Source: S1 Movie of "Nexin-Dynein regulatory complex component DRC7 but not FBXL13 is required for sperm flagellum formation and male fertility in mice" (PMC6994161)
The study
The authors made knockout mice for Fbxl13 (Drc6) and Drc7, genes for parts of a complex that links neighbouring doublet microtubules in the axoneme, the microtubule core of cilia and flagella. They examined fertility, sperm formation, sperm structure and movement, and cilia in other tissues.

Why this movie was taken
It records live spermatozoa from Drc7+/- (heterozygous) males, used as the control for a companion movie of Drc7-/- spermatozoa. According to the methods, spermatozoa from the cauda epididymis were dispersed in TYH or non-capacitating medium for 10 min before motility was observed; which medium was used here is not stated. Single grey-scale panel, no fluorescent marker; it looks like phase contrast, which the methods give for sperm observation. Each spermatozoon has a head and a tail (flagellum). 50 frames; the frame interval and total duration are not stated and no clock is printed. Scale bar 20 µm.

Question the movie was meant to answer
What do the heads and tails of spermatozoa of this genotype look like, and do they move, and if so how?

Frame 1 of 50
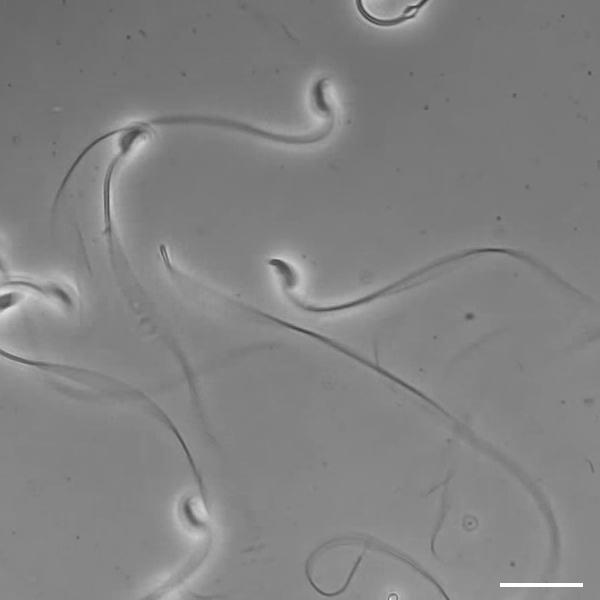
These are mature mouse spermatozoa, each with a compact, hook-shaped head that carries the condensed genome and a flagellum many times longer that drives it. Within the flagellum, dynein motors use ATP to slide neighbouring doublet microtubules of the axoneme. In cilia and flagella generally, the Nexin-Dynein Regulatory Complex links those doublets, helping to turn sliding into bending and to regulate the dyneins. DRC7 belongs to that complex, so these heterozygotes, with one intact allele, test whether half the gene dose still builds a normal tail and supports a beat, and set the baseline for the knockout.

The cells look well formed: several heads have the curved mouse outline, and smooth, slender tails run for roughly 80 µm or more before leaving focus or the field. In the enlarged cell, the thicker first 20 µm or so behind the head fits the mitochondria-wrapped midpiece, before the thinner principal piece. The flagella hold open, S-shaped curves, and some stretches appear smeared or doubled, probably because they swept sideways during the exposure, although defocus and overlap could contribute. A few tails are looped or folded back, which may be a strong bend or a damaged cell. One frame cannot establish beating or swimming.

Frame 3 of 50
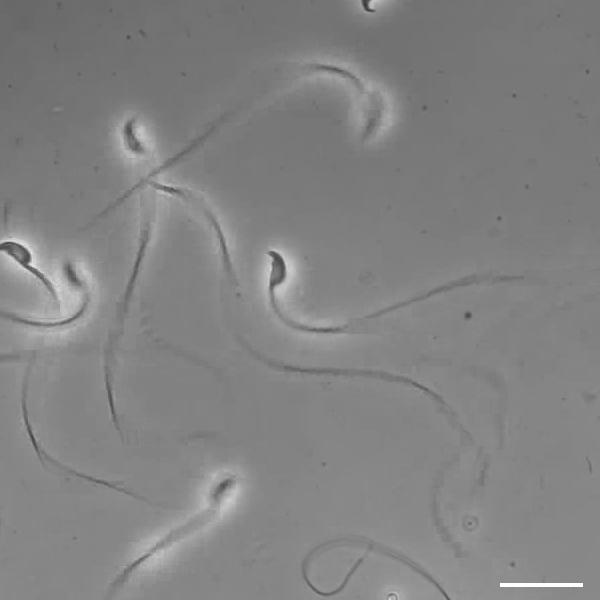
The flagella are actively beating: between these frames their bends change size and, in some cells, direction. In the uppermost spermatozoon, the tail behind the head goes from a trough to an arch while the head swings round and shifts by about 12 µm, and the lower spermatozoon's head moves by roughly 9 µm. Reversal like this is expected when dynein activity switches between opposite sides of the axoneme, so one intact Drc7 allele supports alternating bending here.

The central cell's head stays within a few micrometres as it turns and its tail sweeps, so it may be loosely stuck to the glass; net swimming is not yet established. One long flagellum reshapes strongly with no clear head at its near end; it may be headless, or its head may be out of focus. The looped tail near the lower edge keeps its shape, so it is probably an immotile cell. A free particle beside the cells moves by less than 1 µm, so drift does not explain the larger movements.

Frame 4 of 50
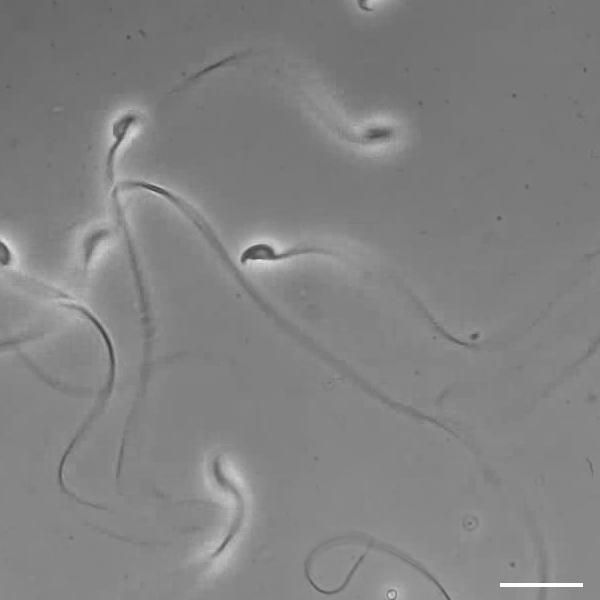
The spermatozoa appear to pass bends from head toward tail tip, as expected when doublet sliding spreads along the axoneme. In the uppermost cell, the arch lay roughly 17 µm behind the head and is now nearer 35 µm, with an opposite curve behind it. The central cell's trough similarly shifts from under 20 µm to about 50 µm along the tail, replaced near the head by a shallow arch. Because the frame interval is unknown, a missed beat could mimic this travel.

The central head pivots about a quarter turn and shifts some 6 µm, probably recoiling against the beat; its progress is still unproven. A loose particle touched by its tail moves about 5 µm while specks around it, probably stuck to the glass, stay put, so the flagellum probably pushed or dragged it.

The upper-left head sharpens, and its neck runs into its own descending tail. The long flagellum's near end now lies against that tail, but it was bare and well apart two to three frames earlier, so it is probably a headless tail that still beats. The looped tail keeps its shape.

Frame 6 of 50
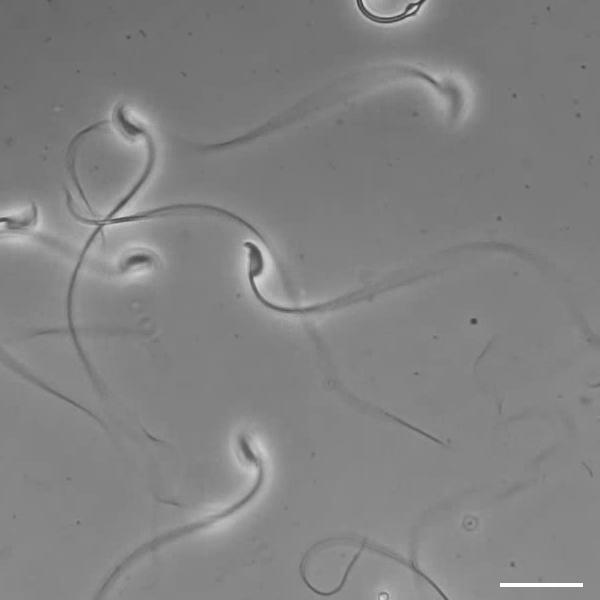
The uppermost spermatozoon turns its beat into travel: its head moves about 20 µm, mostly headward, with the tail trailing, and it now lies some 30 µm ahead of where it was in the first frame. Its midpiece first hooks deeply, then reverses into an opposite arch while the earlier bend appears farther down the flagellum, as expected if dynein activity alternates sides and each bend is passed tailward, pushing on the fluid. Head swing adds to single steps, but the gain is too large and too consistent to be swing alone. The lower cell also gains about 9 µm headward.

The central cell beats just as fully, yet its head stays within about 2 µm while swivelling roughly a quarter turn. That strengthens the idea that its head is stuck and the force goes into rotation. The particle slips back 3-4 µm as this tail sweeps away, so it was free, not attached.

The long flagellum crosses the upper-left cell's tail and ends beyond it in a free, bare end, so it is probably a detached but active tail.

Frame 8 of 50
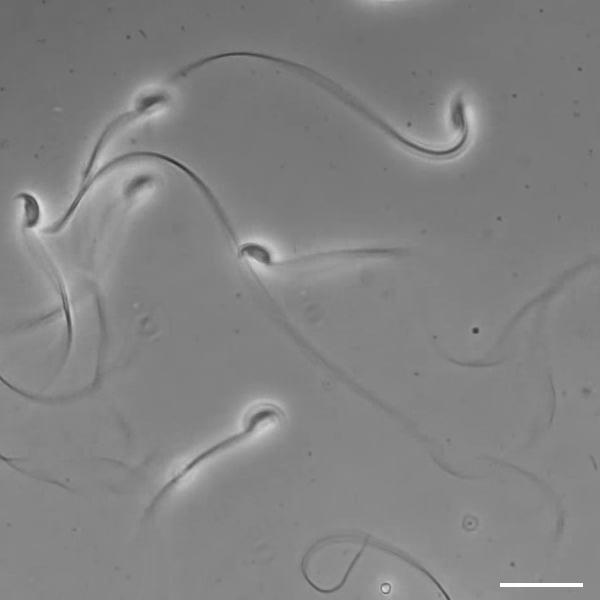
Several spermatozoa turn their beat into progress. The cell just left of the central one advances about 18 µm in a consistent direction over two steps. Its midpiece first hooks almost into a U and then opens out behind the head, probably the working stroke that pushes it along. The upper-left and lower cells also gain roughly 8 µm each, while a free particle shifts only about 2 µm, so drift accounts for little of this.

The uppermost cell gives the best evidence for travelling bends: one arch passes from roughly 15 to 35 to 65 µm behind the head as an opposite bend forms at the neck. Its head swings out about 10 µm and comes back to within some 4 µm of its place two frames ago. It therefore keeps the ground gained before, and the advance comes in bursts with head swing superimposed.

The central head still only pivots. The long flagellum again ends without a head, yet an arch moves along it, so its axoneme probably still has ATP and bends without the head.

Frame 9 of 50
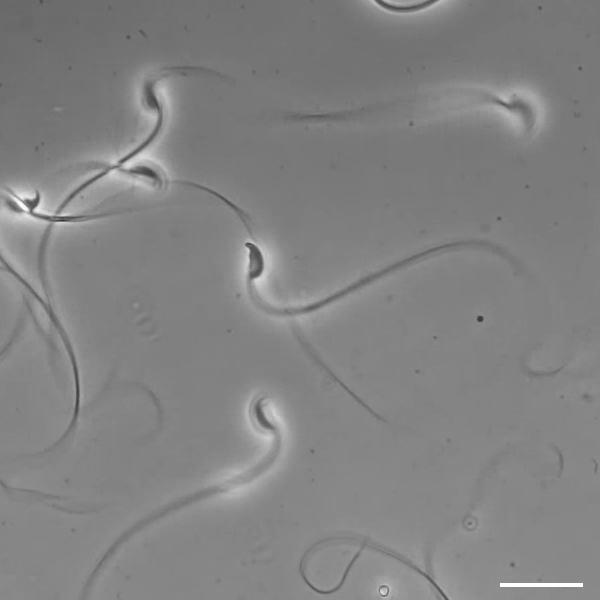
Several spermatozoa have now thrown their tails into the opposite half of the beat, probably because the dyneins doing most of the sliding switch sides of the axoneme. The upper-left cell shows it best: its midpiece forms a new, opposite bend at the neck while the earlier arch, about 15 µm back, now lies near 40 µm, which fits tailward travel. The lower cell also bends sharply behind its head. The central flagellum goes from nearly straight to a deep trough and distal arch, yet its head only pivots about a quarter turn, as expected if tethered.

The uppermost cell opens its deep hook into a nearly straight, motion-smeared tail, carrying its head about 14 µm outward. Part of this may be swing, but it continues the advance of earlier frames.

The long flagellum's near end now lies beneath the head of a cell at the field edge. That is probably a crossing, because the same end was bare and clear of any head one frame earlier. The looped tail keeps its shape.

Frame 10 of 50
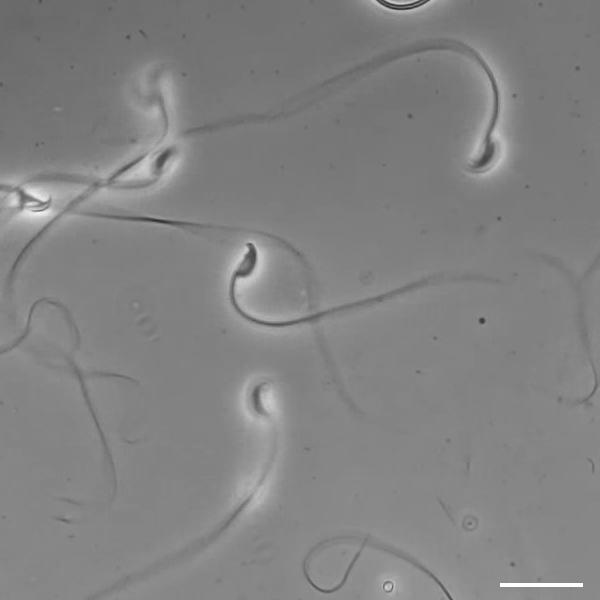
The flagella have moved into another phase of the beat, with proximal bends forming in some cells and unwinding in others, so the population is not in step and each axoneme appears to run its own cycle. The uppermost cell goes from nearly straight to a deep hook, probably as dyneins on one side of the axoneme slide the doublets. Its head swings about 13 µm back toward the tail side, but it still lies some 40 µm ahead of its place in the first frame, so large beat-driven swings ride on real net progress. The lower cell does the reverse: the sharp bend behind its neck opens out while its head moves only about 3-4 µm in this step.

The central head turns through roughly a quarter of a right angle while the tip of its hook barely moves, suggesting that it is stuck near that tip. Its proximal trough tightens as the distal arch flattens.

The upper-left head blurs, probably by rolling or tilting out of the focal plane. The headless flagellum now spans roughly 100 µm, nearly a whole mouse tail; its near end is hidden behind the edge cell. The looped tail keeps its shape.

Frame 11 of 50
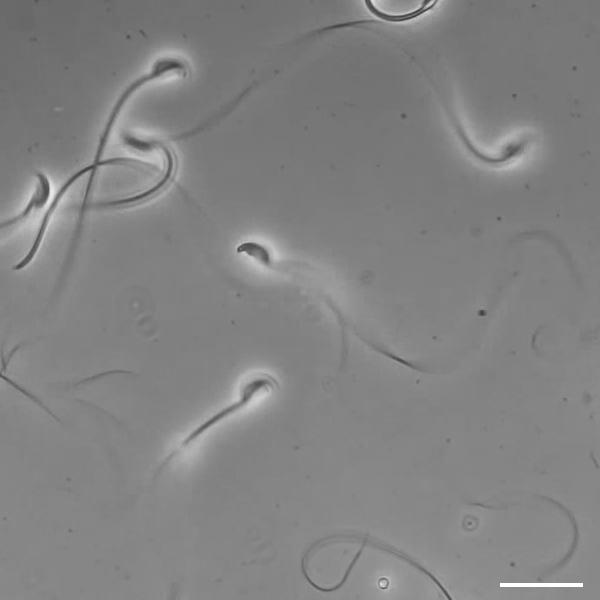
The uppermost spermatozoon reverses the bend behind its neck while the previous arch moves from roughly 28 to 50 µm along the flagellum. This again fits dynein sliding that alternates sides near the base and sends each bend tailward, although the unknown frame interval could hide a missed beat. Its head swings out about 7 µm, as recoil would predict.

The central cell is in a fast phase. Its proximal trough has unwound and its midpiece is smeared by motion, while the head turns about 90° and the neck moves some 8 µm. The hook tip moves only about 3 µm, which supports adhesion near the tip.

The left-edge head goes from a bright, edge-on profile to a full crescent, probably by rolling, so this beat may not be purely planar. The upper-left head is back in focus.

The long flagellum's thick near end is now sharp, bare and clear of every head, so it is a detached tail that still bends. That end lies about 36 µm from its place in the first frame and points the way it is going, so the flagellum is probably swimming midpiece-first without a head. The looped tail keeps its shape.

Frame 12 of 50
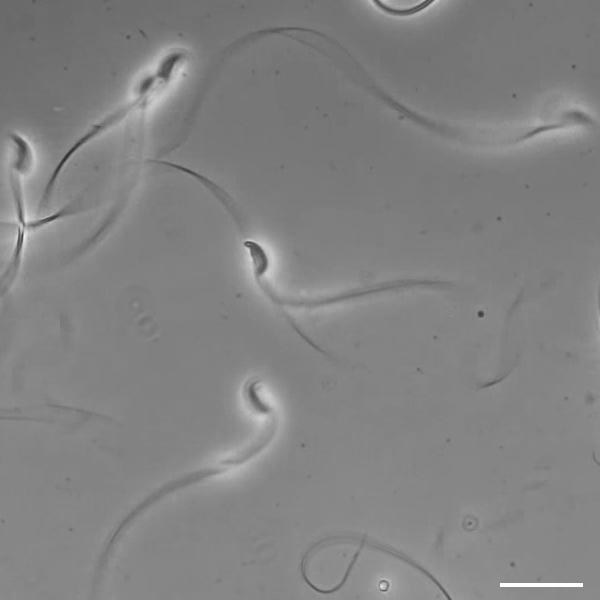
The spermatozoa pass through another fast phase of the beat, and the uppermost cell again shows bends travelling tailward. The trough just behind its neck now lies about 25 µm back, and the next arch shifts from roughly 50 to nearly 80 µm, leaving the midpiece almost straight. That is expected if sliding spreads along the doublets in sequence. Its head goes outward about 16 µm and now lies some 60 µm from its place in the first frame, with the tail trailing, so despite its backward swings this cell is clearly swimming.

The cell with the U-shaped midpiece moves its head about 14 µm, to beside the upper-left head, and the U opens out, probably a power stroke. The left-edge head also shifts about 10 µm as its tail swings. The crossed flagella here are too smeared to assign, including the detached one.

The central head turns about 40° while its hook tip moves only about 2 µm, again fitting adhesion. The lower cell rebuilds a neck bend and more of its tail comes into focus, suggesting that the beat leaves a single plane. The looped tail keeps its shape.

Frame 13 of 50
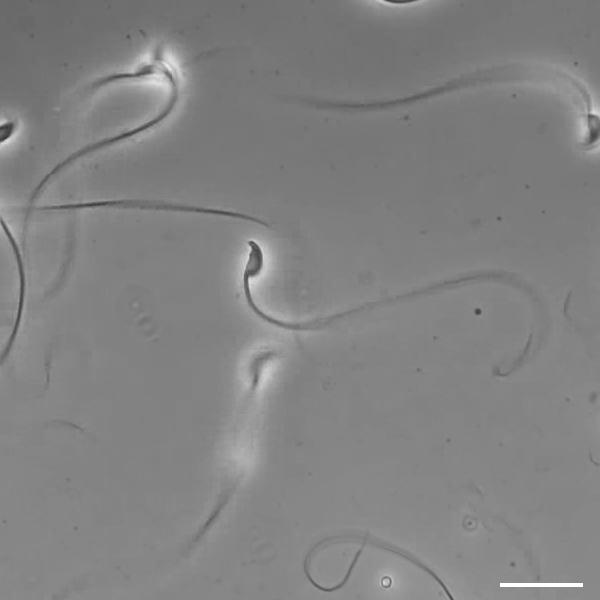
The spermatozoa complete the reversal they were in the middle of, and the bends again travel tailward. In the uppermost cell, the trough about 25 µm behind the neck now lies near 65 µm, and an opposite arch has formed at the neck. That is as expected if dyneins on the other side of the axoneme take over near the base. Its head turns through nearly a right angle and moves about 5 µm, the slow, turning part of a stroke cycle that has carried it some 66 µm since the first frame, to the field edge.

The central flagellum slows enough to resolve as one smooth wave roughly 100 µm long, with a proximal trough and a strongly curved distal end. Its hook tip moves only about 1 µm, again fitting adhesion.

The lower head advances about 8 µm as its neck bend unwinds, bringing its gain to about 40 µm; its blurred midpiece probably left the focal plane or moved fast. One upper-left cell bends its midpiece into a tight arch. The headless flagellum flattens, and its bare near end, in view two frames ago, has passed the field edge, so it is still travelling near-end first. The looped tail keeps its shape.

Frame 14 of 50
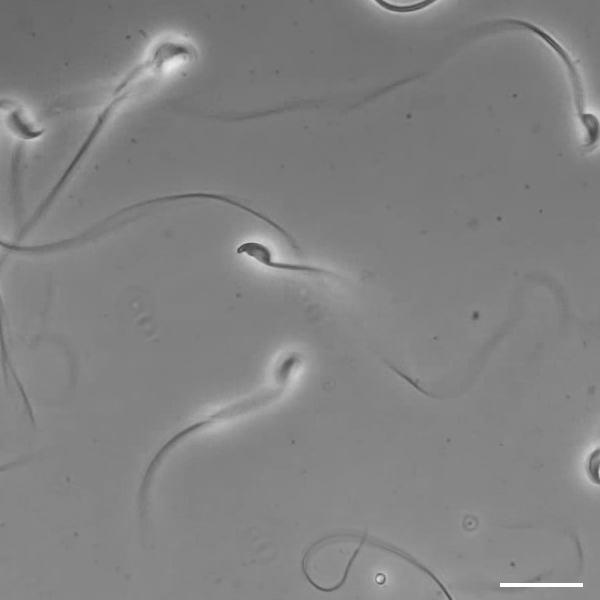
The central spermatozoon goes through another half-beat, in which its bends clearly move tailward. The trough about 20 µm behind the neck now lies near 55 µm, and the arch beyond it has moved closer to the tip. The region behind the neck is nearly straight, as expected while dynein-driven sliding reverses there. Its head turns about 75°, yet the hook tip moves only 3 to 4 µm while the neck moves about 6 µm, so adhesion near the tip is still likely, though not rigid.

The lower cell bends behind its neck again, and its head moves about 6 µm sideways. The uppermost head, now at the field edge, stays nearly still while its arch grows and shifts from roughly 20 to 30 µm, so this step adds no visible progress.

The upper-left tight arch opens almost straight. The headless flagellum regains an arch, so it goes on bending after its bare near end has left the field. Another head appears at the right edge, probably having swum or swung in. The looped tail is unchanged.

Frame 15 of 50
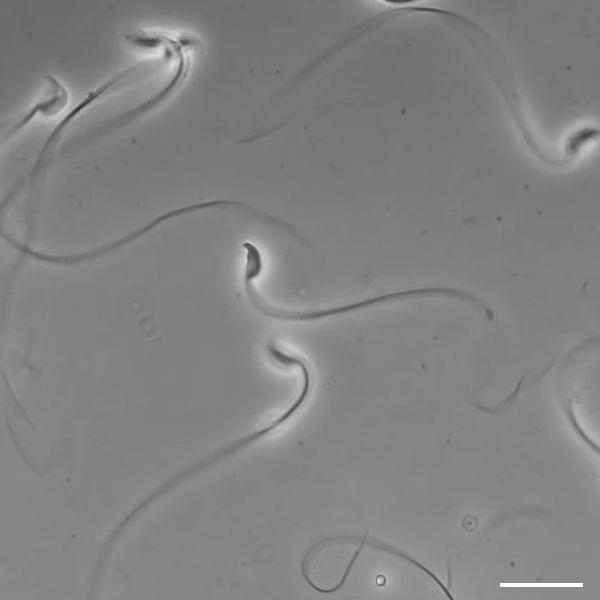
Three cells reach the same phase of the stroke: a bend forms behind the neck while an opposite one moves tailward. In the uppermost cell the arch shifts from roughly 30 to 50 µm as a trough appears at its neck. In the lower cell the distal bend moves from about 35 to 60 µm, its midpiece curls and its head swivels. Both heads shift only 3-4 µm, so this step gives little thrust, but the lower cell has already gained about 45 µm since the first frame, so the pause belongs to an uneven advance. One Drc7 copy sustains large, alternating bends.

The central cell rebuilds its trough about 15 µm behind the neck. Its head turns about 60° and its neck moves about 7 µm, but its hook tip only 2 to 3 µm, again fitting a flexible attachment. A particle near its path shifts about 3 µm, probably pushed by the tail.

The right-edge head gives way to a curved tail. The headless flagellum's arch moves toward its far tip, so bends still travel from the midpiece end outward without a head; where it crosses the upper-left cells its near part cannot be followed. The looped tail keeps its shape.

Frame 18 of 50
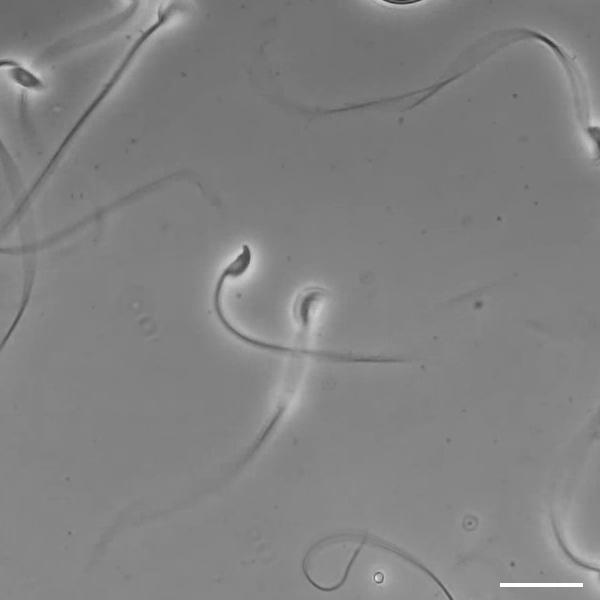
The lower spermatozoon keeps turning its beat into progress. Its head gains ground headward over successive frames, about 13 µm in all, adding to an advance that now totals nearly 60 µm since the first frame. It crosses the central cell's flagellum without disturbing it, so it probably swims at a slightly different depth. Both upper-left cells also move outward, one by roughly 9 µm and the other until its head leaves the field.

The central cell builds one deep bend behind its neck over three steps, and its head turns about 40° around a nearly fixed hook tip. That fits a slow phase of dynein-driven bending in a tethered cell, although sampling close to the beat rate could also make it look gradual.

The headless flagellum's far end lies over 20 µm nearer the field edge. With its bare end leading out of view, this is probably its own beat pulling it along, though its bends changed too much for the distance to be exact. The looped tail keeps its shape.

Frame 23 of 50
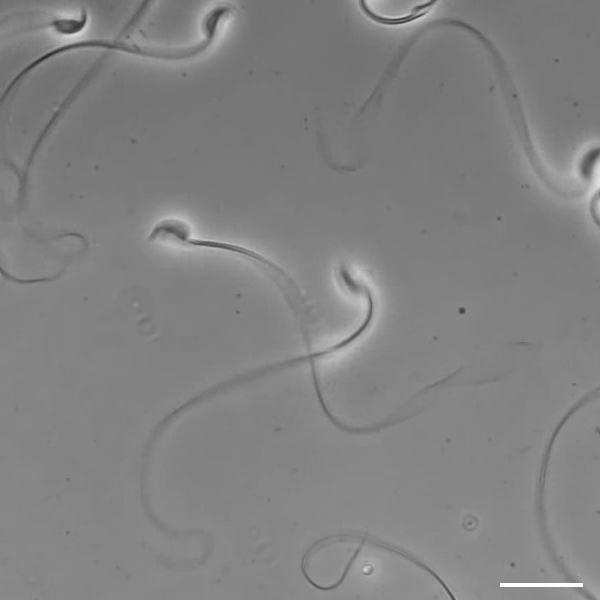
The central spermatozoon now behaves like a swimmer: its hook tip, nearly fixed through earlier frames, jumps about 8 µm and ends some 23 µm away, while the head moves a net 18 µm or so headward. I would limit the tethering idea to the earlier frames; its attachment has probably given way or slipped, so thrust no longer goes only into pivoting.

The lower cell gains about 12 µm in a zigzag. Both cells return to similar shapes, with similar bends behind the neck, about every third frame, so their dynein-driven sliding is probably cyclic. That could be one beat per three frames or several beats missed between samples, and the frequency stays unknown. The head swings from side to side while the cell gains ground.

The headless flagellum's tip withdraws about 30 µm toward the field edge, so this tail goes on propelling itself. The uppermost head, after its long advance, only oscillates within several micrometres at the edge while its tail keeps beating, so it may have stuck or met an obstacle there. The looped tail keeps its shape.

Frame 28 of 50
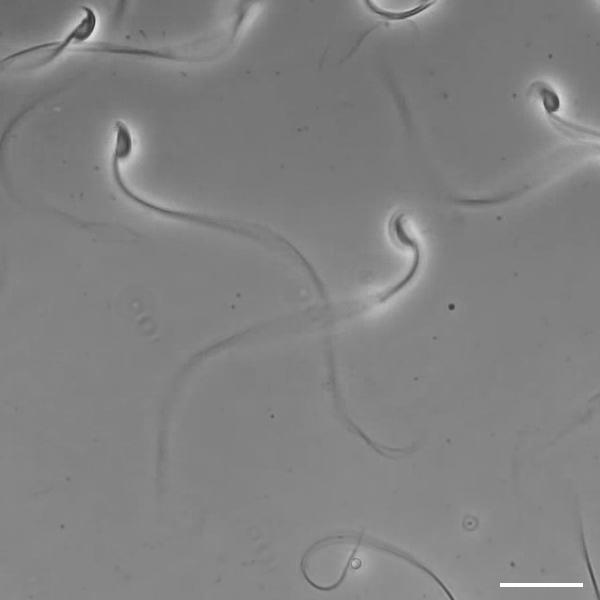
The central and lower spermatozoa are now both clearly swimming, so a single intact Drc7 allele supports sustained propulsion as well as bending. The central cell gains about 24 µm headward in mostly small steps, with its tail trailing, which confirms that it is free of its earlier attachment. The lower cell gains about 17 µm while its head yaws, as expected when dynein-driven bends alternate and the head recoils against each stroke. For one frame the central head becomes broad and pale as it swings, probably from fast motion or rolling out of focus.

The three-frame rhythm does not hold for every cell: the central cell now returns to a similar shape after about four frames, while the lower cell keeps a different, less clear pattern, so the true beat frequency remains unknown.

At the field edge another spermatozoon enters head first, crossing the tail of the uppermost cell, whose own head has been at that edge. The looped tail keeps its shape while a particle beside it shifts, consistent with immotility.

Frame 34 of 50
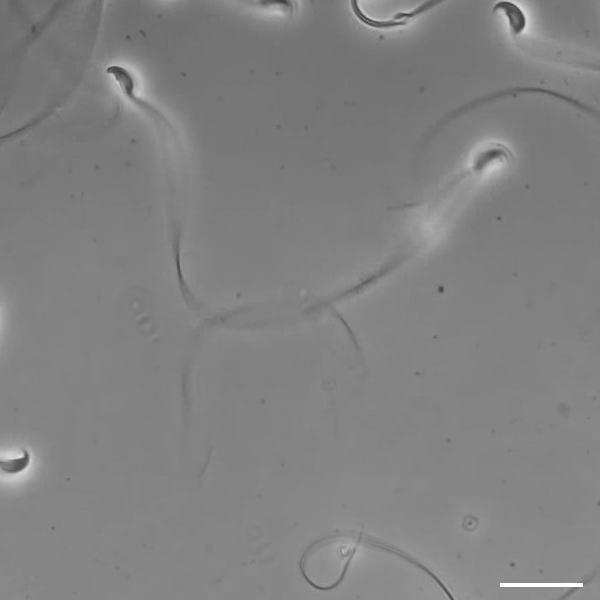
The two swimming spermatozoa keep turning repeated bending into forward travel, each at its own rhythm. The one with its head near the upper left gains about 15 µm headward in a zigzag. Its neck bends deeply to one side for two frames, then its midpiece straightens in a pale smear, and this cycle repeats about every four frames. That suggests an asymmetric beat with a fast reversal, probably as dynein activity switches sides of the axoneme.

The other swimmer gains roughly 27 µm, almost half of it in the last step, and mostly repeats every three frames. So do the turns of the cell that entered at the right, whose head swings about 11 µm per step yet nets some 20 µm. These differences fit independent axonemes, although missed beats still hide the true frequencies. The second swimmer's head turns pale again, probably by rolling or leaving focus.

Another hooked head enters at the left edge. Two free particles creep 4-5 µm in this interval, partly along the first swimmer's path, so weak flow may supply up to a third of its gain but little of the second swimmer's.

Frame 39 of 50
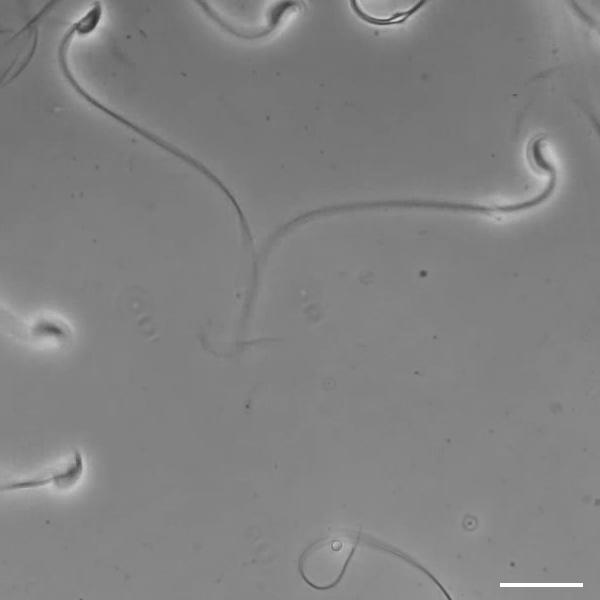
The right-hand swimmer now converts a very regular beat into even propulsion. It repeats nearly the same three-frame cycle: the midpiece blurs pale, then flattens, then curls into a tight hook behind the head. Comparing like phases, each repeat gains about 8 µm headward, so this is net travel rather than recoil. Probably dyneins on one side of the axoneme build the hook and those on the other unwind it. The blur suggests fast motion or leaving focus, and missed beats remain possible.

A free particle beside its tail drifts about 6 µm rearward, and another free particle far from that tail drifts about 3 µm the same way, so a weak common current is likelier than fluid pushed by this flagellum.

The left swimmer gains about 17 µm, mostly while its deep neck bend unwinds, suggesting uneven thrust; the current may add several micrometres to that. Both now show smooth flagella of roughly 100 µm, so one Drc7 copy supports near-full-length, motile tails here. At the left edge, two more spermatozoa advance head first, by roughly 10 and 13 µm, against the current, and another hooked head comes in at the top edge.

